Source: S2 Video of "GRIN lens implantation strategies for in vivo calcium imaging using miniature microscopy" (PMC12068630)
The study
A surgical protocol for implanting gradient-index (GRIN) relay lenses in the mouse brain, so that neural calcium activity can be recorded with a head-mounted one-photon miniature microscope. It covers several brain regions, lens sizes and ways of handling the overlying tissue.

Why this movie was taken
It is the example raw recording from the prelimbic cortex (PrL, part of the medial prefrontal cortex), made with a UCLA Miniscope V4 through a relay lens 1 mm in diameter and 4 mm long. The mouse had surgery at six to eight weeks old; imaging normally follows about three weeks of recovery. Single greyscale panel: the signal is fluorescence of a genetically encoded calcium indicator (GCaMP type; the exact indicator, virus and mouse line are in a table not seen here), brighter when calcium rises. The video is raw, so presumably without motion correction or cell extraction. Frame rate, scale and the animal's behaviour are not stated for this clip; about half of the 1000 frames are repeats.

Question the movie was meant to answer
What does the raw calcium signal in PrL look like through this implanted lens, and can activity of individual cells be seen?

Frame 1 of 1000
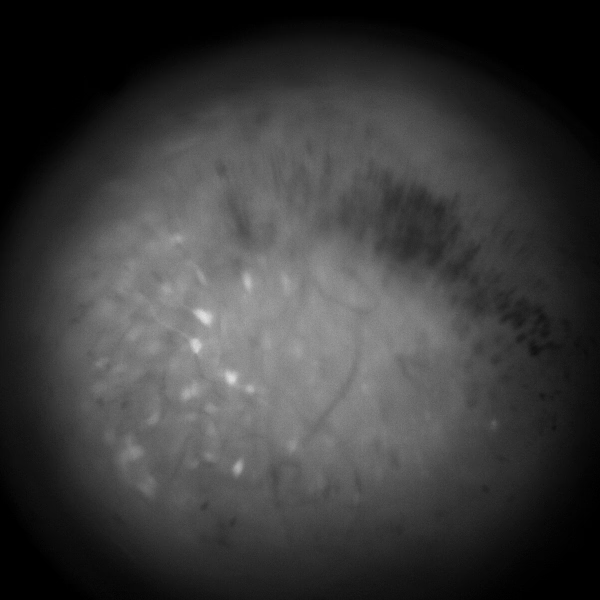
The prelimbic cortex holds excitatory pyramidal neurons and local inhibitory interneurons, whose firing is known to help guide choice, threat responses and goal-directed behaviour. When a neuron fires, voltage-gated channels admit calcium; the GCaMP sensor binds it through its calmodulin domain and brightens, then dims as pumps and buffers clear the ion. Each flash is therefore a slow, smoothed report of a spike or burst. The recording tests whether neurons beneath the implanted lens survive, express the sensor and can be told apart as they fire.

At this moment a handful of somata stand out sharply, clustered on one side of the field, and one sends out a long thin process, probably a dendrite, so the sensor fills neurites and the cell's shape looks preserved. Softer blobs around them are probably cells above or below focus, and the diffuse glow probably sums out-of-focus cells and neuropil, which one-photon light cannot reject. Capillaries and larger vessels run through the tissue as dark lines because haemoglobin absorbs the light; the mottled dark band may be residual blood or surface debris. One frame cannot separate firing from strong expression or chronically high calcium in an unhealthy cell; only changes over time will.

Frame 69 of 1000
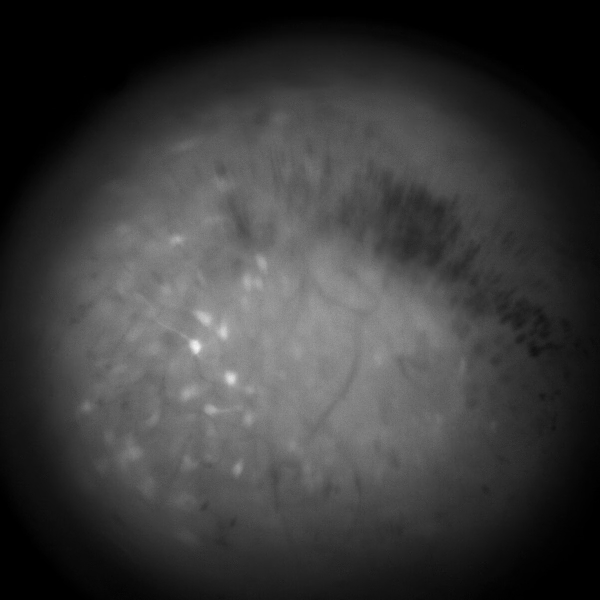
Individual prelimbic neurons are now changing calcium independently, which answers the question the first frame left open: much of this signal is activity, not just fixed expression. The soma with the long process brightens, while the wedge-shaped soma beside it fades gradually, probably as pumps clear its calcium and the sensor releases what it bound. Neighbours moving in opposite directions, with the vessels staying in place, argue against a focus or illumination change.

Other cells join at different times. A soma with a short lateral process appears early and keeps strengthening, so calcium is probably rising in its neurite too, perhaps as spikes spread back into a dendrite. Next to the wedge-shaped soma, a previously indistinct cell climbs steadily, which suggests repeated spikes summing in the slow sensor. Near the large vessel, one soma climbs from the start, and another emerges from about frame 40 right beside a cell that is fading. This staggered recruitment looks like sparse, asynchronous firing rather than one population-wide burst, though without behaviour its cause is unknown.

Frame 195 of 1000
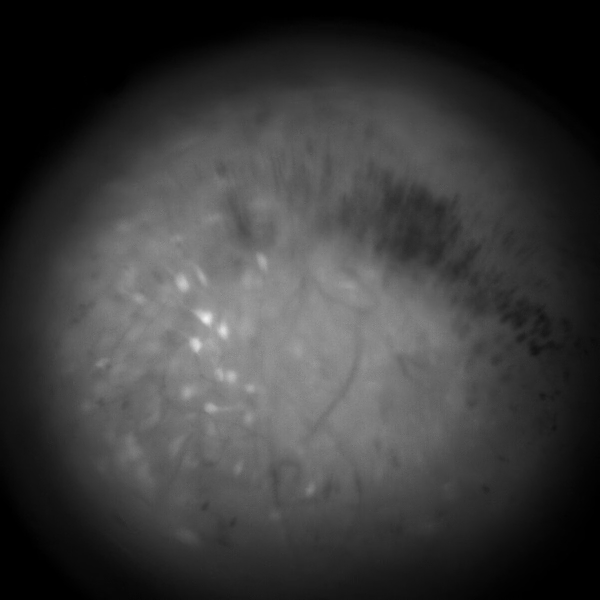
The active set of prelimbic neurons is turning over, with calcium falling in some cells while neighbours start to fire. The wedge-shaped soma, which had faded earlier, reverses at about frame 103, climbs steadily to a peak near frame 165 and then begins to dim. Its return shows a reversible signal in a cell that can clear calcium and respond again, which argues against chronic overload. A ramp lasting some 60 frames probably reflects a train of spikes summing in the sensor, and the slower fall combines calcium clearance with sensor unbinding. As the soma fills, a thin process appears at its tapered end.

The soma with the long process dims until about frame 177, its neurite sinking ahead of it, and has just begun to recover by frame 195. The wedge-shaped cell's process runs roughly parallel to that neurite, which would fit pyramidal neurons with aligned apical dendrites, though shape alone cannot prove the type.

Near the large vessel, one soma fades while another loses calcium and then rebounds from about frame 165. A round soma and a slender neighbour above the wedge-shaped cell climb together from about frame 100, perhaps through shared input. Another soma emerges later, beside a fading one, and a cell near the lower vessels brightens from about frame 140.

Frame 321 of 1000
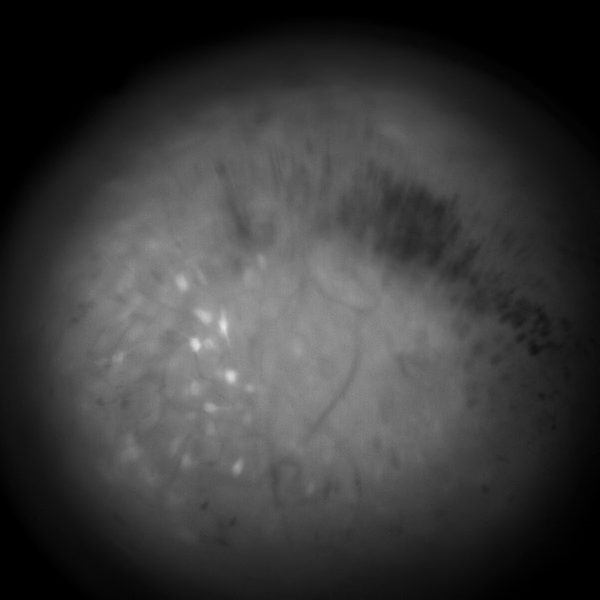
Calcium now rises in a different subset of prelimbic neurons while the wedge-shaped soma continues its slow decline. The soma with the long process fires again: it brightens through about frame 255 and its thin neurite becomes visible again, then both fade, the neurite faster. Soma and neurite rising together support the earlier idea that spikes carry calcium into the dendrite.

Beside the wedge-shaped cell, a compact soma appears to turn into a bright spindle with a process at each end, but two overlapping cells explain this better. From about frame 203 to 311 calcium rises in the spindle's centre and tips while the compact soma, centred slightly to one side, keeps losing it. A bipolar shape suggests an interneuron but does not prove it. In the same way, a small soma at the wedge's tapered end brightens from about frame 201 to 255 while the wedge itself dims.

Of two touching somata below, one climbs strongly from about frame 205 as its partner fades, so adjacent cells are controlled separately. The round soma above outlasts its slender neighbour, weakening the shared-input idea. A cell beside the long-process soma and another at the cluster's lower edge brighten late.

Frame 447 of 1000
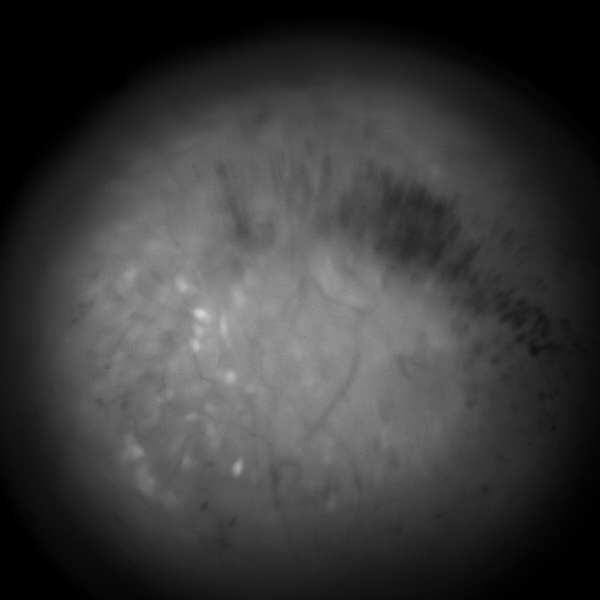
Activity shifts again: calcium falls in the cells that dominated the last interval while new neighbours fire. The spindle-shaped cell fades steadily throughout, its two thin ends sinking along with its centre, as expected if calcium had filled its own neurites.

The small soma at the wedge's tapered end begins to climb at about frame 365 and is bright and compact by frame 447. The wedge-shaped soma itself keeps losing calcium. The rise is centred more than half a soma width from the wedge's centre, so a separate, overlapping neuron is firing rather than the wedge recovering. Its slow ramp probably reflects scattered spikes summing in the sensor. Between this cell and the fading long-process soma below, a previously indistinct cell emerges from about frame 370 and is distinct by frame 427, making a row of three separable somata.

At the cluster's edges, blurred cells brighten late, probably out of focus, while the lower-edge soma strengthens to about frame 405 and stays bright. Small cells beyond the curved vessel brighten briefly around frame 342, so activity is not confined to the main cluster.

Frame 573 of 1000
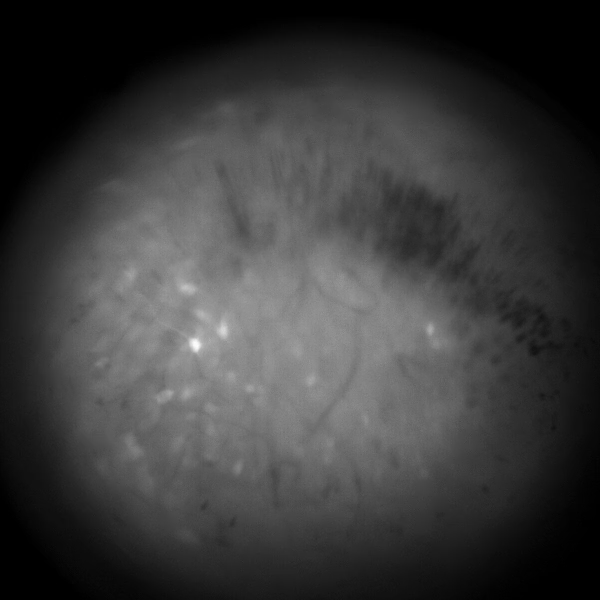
Prelimbic activity moves on to yet another subset, and one neuron dominates. The lowest soma of the row of three, the long-process cell seen earlier, gains calcium steadily from about frame 455 and is brightest around frame 559. As it climbs, its long straight neurite emerges from the background by frame 510 and is still visible at frame 573. Sustained firing probably sums in the sensor while calcium also rises along the process. A long, straight process would suit a pyramidal apical dendrite, but an axon is not excluded.

The two somata above it fade over the same period, so even tightly packed neighbours remain independent. The compact soma that overlaps the spindle-shaped cell fires again from about frame 505. The spindle's tips stay dim, so the spindle itself has not joined, and the compact cell's earlier fade was reversible.

An elongated soma beside the fading round one gains calcium slowly from about frame 420. A cell pair at the lower left of the cluster lights up from about frame 435 and the lower-edge soma declines. Cells across the field, near the dark band, appear from about frame 500, so responsive neurons are also present far from the main cluster.

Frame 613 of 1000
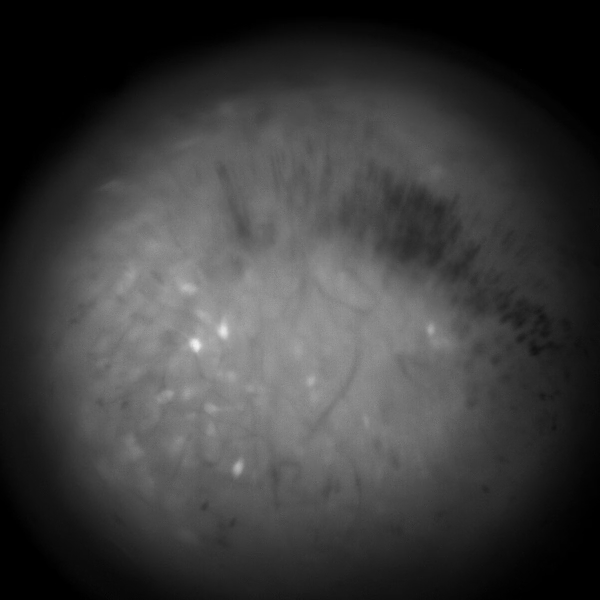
Calcium drains from the long-process neuron's neurite ahead of its soma, while firing grows elsewhere in the cluster. From their peaks around frames 551–559 to frame 613, the process loses about two thirds of its gain but the soma only about a quarter. The process is compared with the tissue just beside it, so even haze does not explain the difference. In layer 5 neurons of visual cortex, GCaMP6s signals also rise and decay more slowly in the soma than in dendrites [PMC6974354]. Faster clearance in a thin neurite, with more membrane per volume, is a likely cause here. The compact soma overlapping the spindle holds its recovered signal and strengthens slightly, probably through continued firing.

The clearest new rise is in an oval soma at the cluster's lower edge, which brightens from about frame 573 to 613. Its gradual climb suggests summed spikes rather than one brief burst. Between it and the bright neurons, the soma with a short lateral process also strengthens, its process becoming visible with it. The lower-left pair fades, and the cells near the dark band are past their peaks, so the active subset keeps turning over.

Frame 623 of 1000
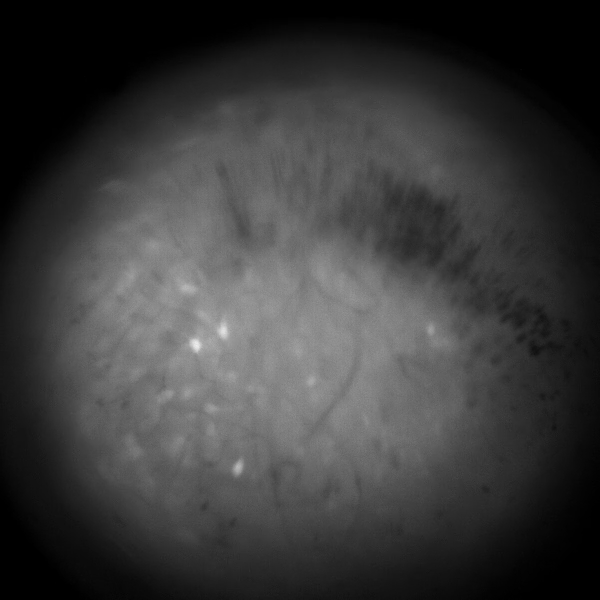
Few prelimbic neurons change calcium much over these ten frames, and most of the change is a small decline, probably calcium clearance and sensor unbinding with no new burst strong enough to see. The compact soma dims slightly, and the soma with the short lateral process has stopped climbing. A small soma near the curved vessel and the one beside the dark band fade by roughly a tenth. The whole field dims by only 2–3% and the vessels stay equally sharp, so these declines are probably real calcium loss.

The long-process soma loses a little signal, and the oval soma at the cluster's lower edge levels off near its peak. Continued firing could be replacing the calcium they clear, but slow sensor decay would look much the same over so short a stretch. Only faint new rises are under way, in a slender cell and another soma in the upper cluster.

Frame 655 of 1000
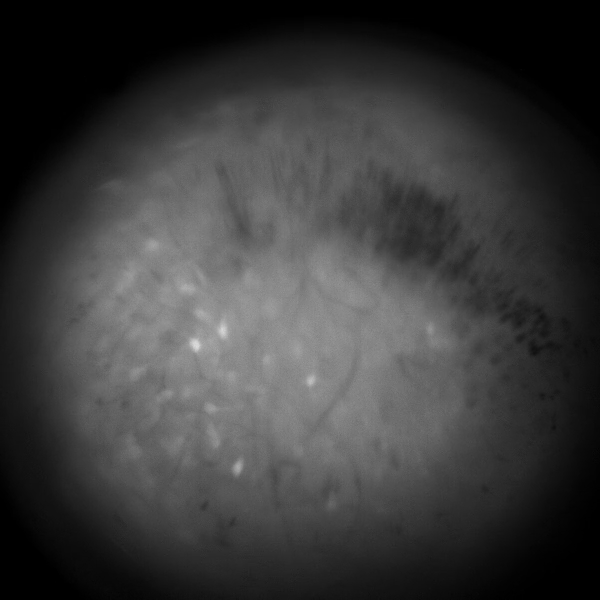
Prelimbic activity picks up again after the brief lull, with calcium rising in many weaker cells while the brightest ones slowly lose it. An elongated cell above the oval soma climbs from about frame 620, and a thin streak in the upper cluster becomes visible. The short-process soma regains calcium after about frame 640, so its decline was only a pause. Near the curved vessel, a small soma reverses its fade at about frame 627 and brightens steadily through frame 655, probably as new spikes add calcium before the last load clears. A faint neighbour between it and the cluster emerges from about frame 640, and cells at the cluster's outer edge and near the lower vessels also strengthen.

These rises do not start together: the outer-edge cell began near frame 590, the streak near 600 and the others between about 610 and 645. Such staggering fits separate firing better than one common input or a focus shift, which would act on all of them at once. The long-process, compact and oval somata dim slightly, consistent with clearance outpacing any continued firing.

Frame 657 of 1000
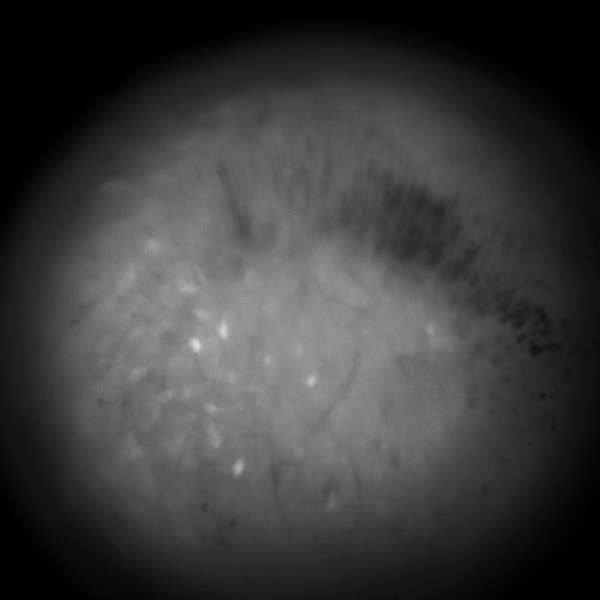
No prelimbic neuron shows a clear new calcium event over these two frames. The long-process, compact and oval somata stay bright, and the small soma near the curved vessel keeps its recent gain. So short an interval mainly shows the slow side of the signal: calcium clearance and sensor unbinding outlast it, so a bright soma need not be firing at this moment.

The short-process soma and its neurite keep their signal, and the vessels stay as sharp as before. Cells and vessels shift together by a very small fraction of a soma width, so the brain has probably moved slightly relative to the lens, sideways rather than out of focus.

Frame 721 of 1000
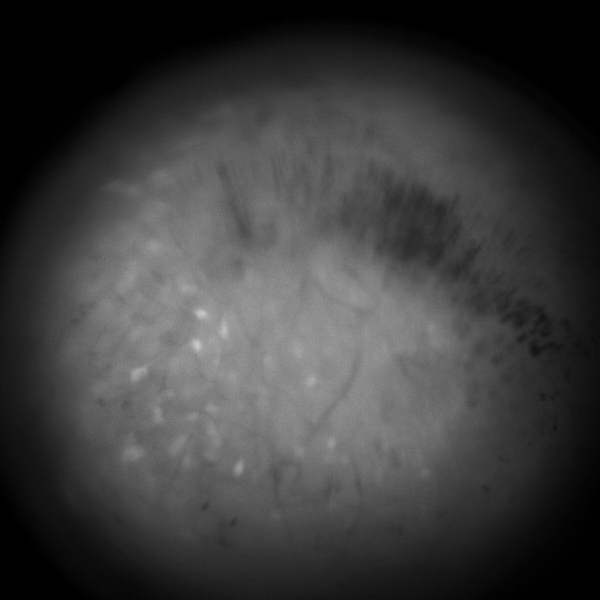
Activity in the prelimbic cortex passes to another subset of neurons, while calcium falls in the cells that had dominated. The soma just above the long-process cell brightens steadily from about frame 650 and stays bright through frame 721. This is the small neuron at the wedge's tapered end, firing again after its rise near frame 447; the wedge-shaped soma itself stays dim. A soma at the cluster's outer edge climbs in parallel, and by frame 721 a faint thin process extends from it toward the long-process cell. Calcium has probably entered that neurite, but its direction does not show that the cells are connected.

Further recruits follow in sequence: a small cell near the lower vessels rises quickly between about frames 671 and 689, an upright cell in the lower cluster climbs from about frame 677, and a broad, blurred soma at the lower left from about frame 690. Meanwhile the long-process, compact, oval and curved-vessel somata decline gradually, consistent with clearance exceeding new calcium entry. Opposite changes in neighbouring cells, with vessels steady, argue against focus drift as the main cause.

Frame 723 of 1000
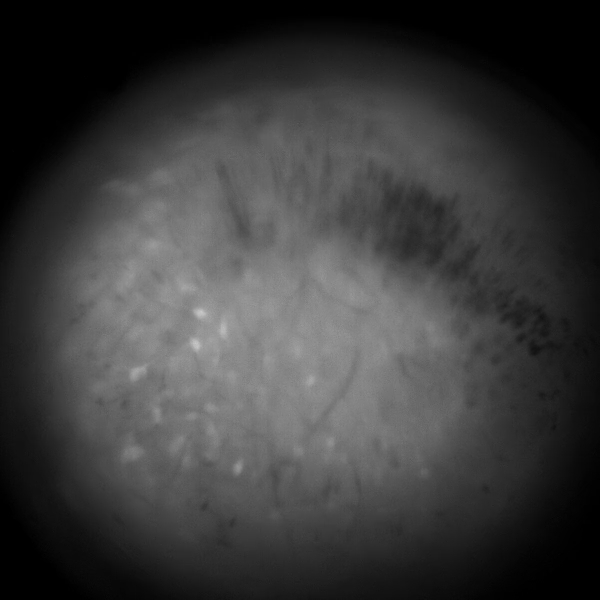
No prelimbic neuron starts a clear new calcium event in these two frames; the tissue itself moves slightly instead. Somata and vessels shift together by less than a tenth of a soma width, which fits the brain moving relative to the lens, perhaps with breathing, pulse or head movement, though this clip cannot say which.

The small soma at the wedge's tapered end, the long-process soma, the compact soma and the outer-edge soma all keep their calcium signal, as does the blurred recruit at the lower left. These cells are therefore still within the slow transients already described, and their brightness does not show whether they are spiking at this moment. Fine vessels in the lower part of the field lose some definition, so motion blur or a slight focus change could soften faint cells, such as the one beside the dark band, without any calcium loss.

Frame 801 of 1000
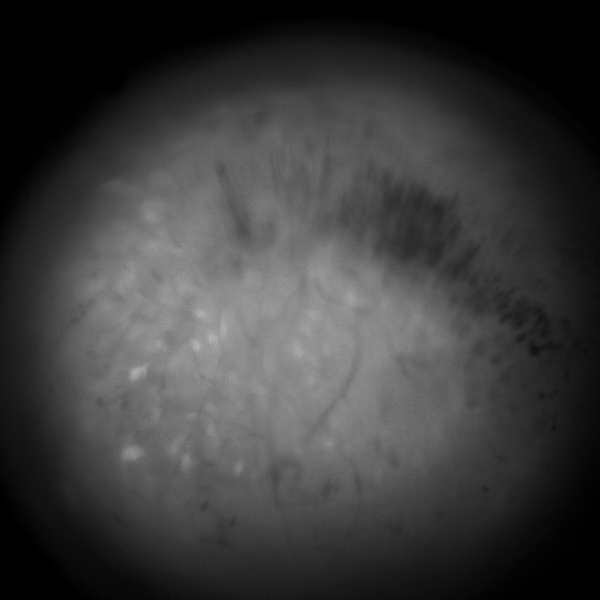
Calcium drains from the neurons that led the last interval while a few others take over. The long-process soma, the compact soma and the small soma at the wedge's tapered end dim gradually, leaving only the spindle's faint outline. The small soma near the curved vessel sinks almost into the background by about frame 788. These slow declines fit clearance and sensor unbinding outpacing new calcium entry.

Between the long-process and spindle cells, a previously indistinct soma starts to rise near frame 770 and is clear by frame 801. Its rise against fading neighbours suggests fresh spiking. On the other side of the long-process soma, a small cell also brightens, peaking near frame 787. The blurred lower-left soma and the outer-edge soma strengthen to about frame 775 and stay bright, the outer one with its thin process visible, so repeated firing may be sustaining their calcium. A cell in the lower cluster climbs to about frame 785, and small somata around the curved vessel brighten by frame 801.

The vessels are no sharper at frame 801 than before, so these separate rises are unlikely to come from a focus shift.

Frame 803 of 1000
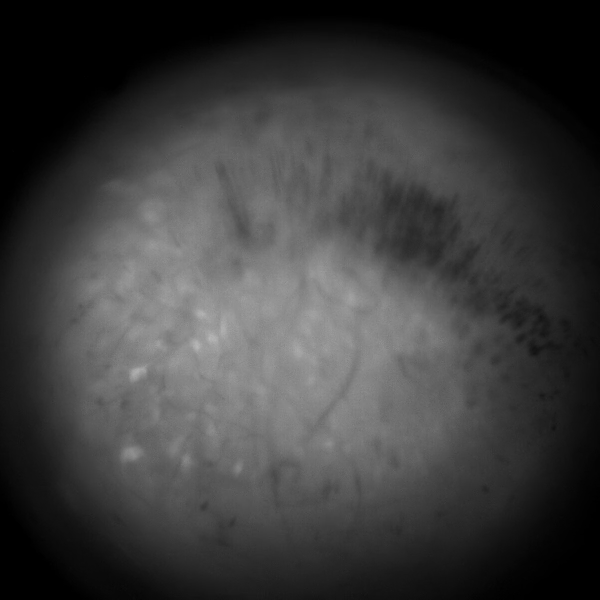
No prelimbic neuron starts a clear new calcium event over these two frames. The outer-edge soma remains the brightest cell in the cluster, and the blurred lower-left soma and the lower-cluster cells hold their signal. The soma that recently emerged between the long-process and spindle-shaped cells is still distinct and gains slightly. Its persistence supports a real calcium rise, because the sensor should release calcium over a longer time than this interval, whether or not the cell is still spiking.

The tissue hardly moves and the vessels keep their definition, so the steady signals are not disturbed by motion or focus here.

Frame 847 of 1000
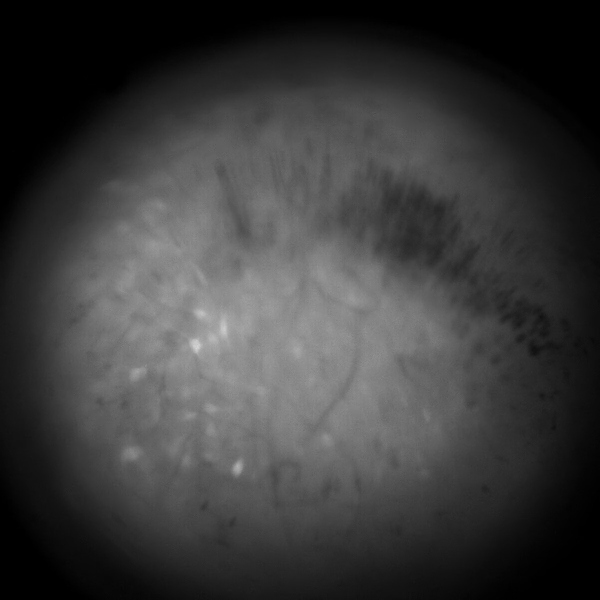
After an interval with few new starts, calcium begins to rise in about a dozen neurons within some 30 frames, while the cells that led the last interval lose it. The long-process soma climbs from about frame 815 and becomes the brightest in the cluster, its neurite gaining contrast with it. The spindle-shaped cell also rises, this time with its tips, so the spindle itself and not only its compact neighbour is firing. The small soma at the wedge's tapered end climbs as well. Such close starts could reflect shared input, but a wave of this size could still be coincidence. The soma between the long-process and spindle cells dims after about frame 813, so neither a focus shift nor scattered light from bright neighbours easily explains the pattern.

The oval soma at the cluster's lower edge starts earlier, around frame 800, and climbs throughout, probably through summed spikes. Two small somata in the lower cluster, one of them the short-process cell, rise from about frame 815, together with a thin streak above the wedge-shaped cell; a small cell beyond the curved vessel follows by frames 840–847.

The outer-edge soma fades gradually and its process becomes hard to trace; the blurred lower-left soma weakens too, consistent with clearance exceeding new calcium entry.

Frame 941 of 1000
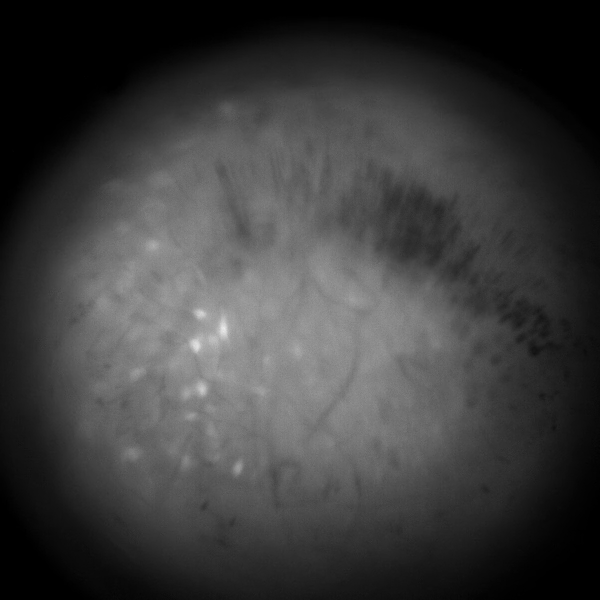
Calcium surges in the spindle-shaped neuron, which overtakes the long-process soma as the brightest cell. It climbs through frame 878, is brightest around frames 894–910 and then dims partly, while its tapered ends stand out with its centre. Soma and ends rising together fit one firing cell filling its own neurites, although the overlapping compact neighbour may add some signal.

Below the long-process soma, two adjacent somata start to rise by about frames 835–850. One keeps strengthening through frame 941 while its partner peaks near frame 900 and fades, so their near-simultaneous start, perhaps from shared input, does not bind them to the same firing. A soma in the upper cluster brightens to about frame 900 and then weakens, and another near the upper edge of the field appears late.

The small soma at the wedge's tapered end strengthens modestly. The oval lower-edge soma peaks near frame 865 and then loses calcium, and the outer-edge soma and cells around the curved vessel decline too, consistent with clearance exceeding entry. These opposite trends, with vessels in place, argue against a focus change.

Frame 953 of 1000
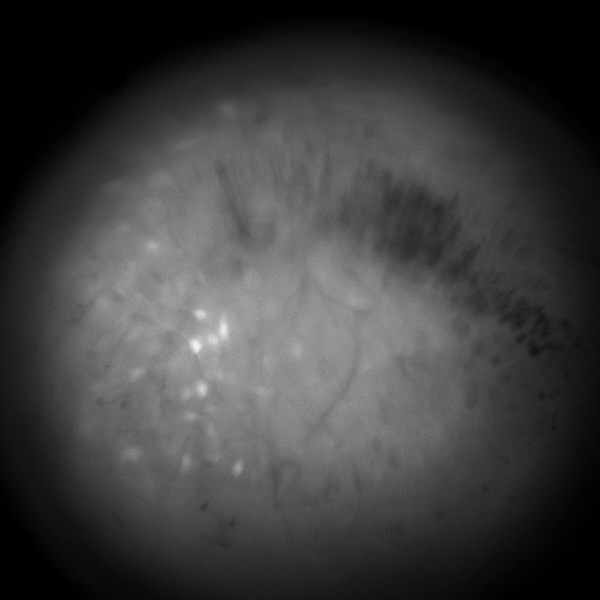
The long-process neuron starts a fresh calcium rise and again becomes the brightest cell, overtaking the spindle-shaped one. Its soma turns upward at about frame 940 and stays high through frame 953, while its thin, straight neurite emerges from the haze. The rate of rise matches its earlier climbs, so the same kind of spike train, summing in the sensor, is likely, with calcium entering the neurite at nearly the same time as the soma. The recurring pairing strengthens the case that the process belongs to this cell and is invaded by its spikes.

The small soma between these two cells also brightens, and its rise had already begun near frame 920, before the long-process soma turned. Scattered light from that neighbour therefore did not start it. Shared input could still recruit both.

The spindle-shaped soma keeps fading slowly, consistent with calcium clearance. Most other cells hold their level. With vessels steady and adjacent cells changing in opposite directions, focus drift is unlikely to be the main cause.

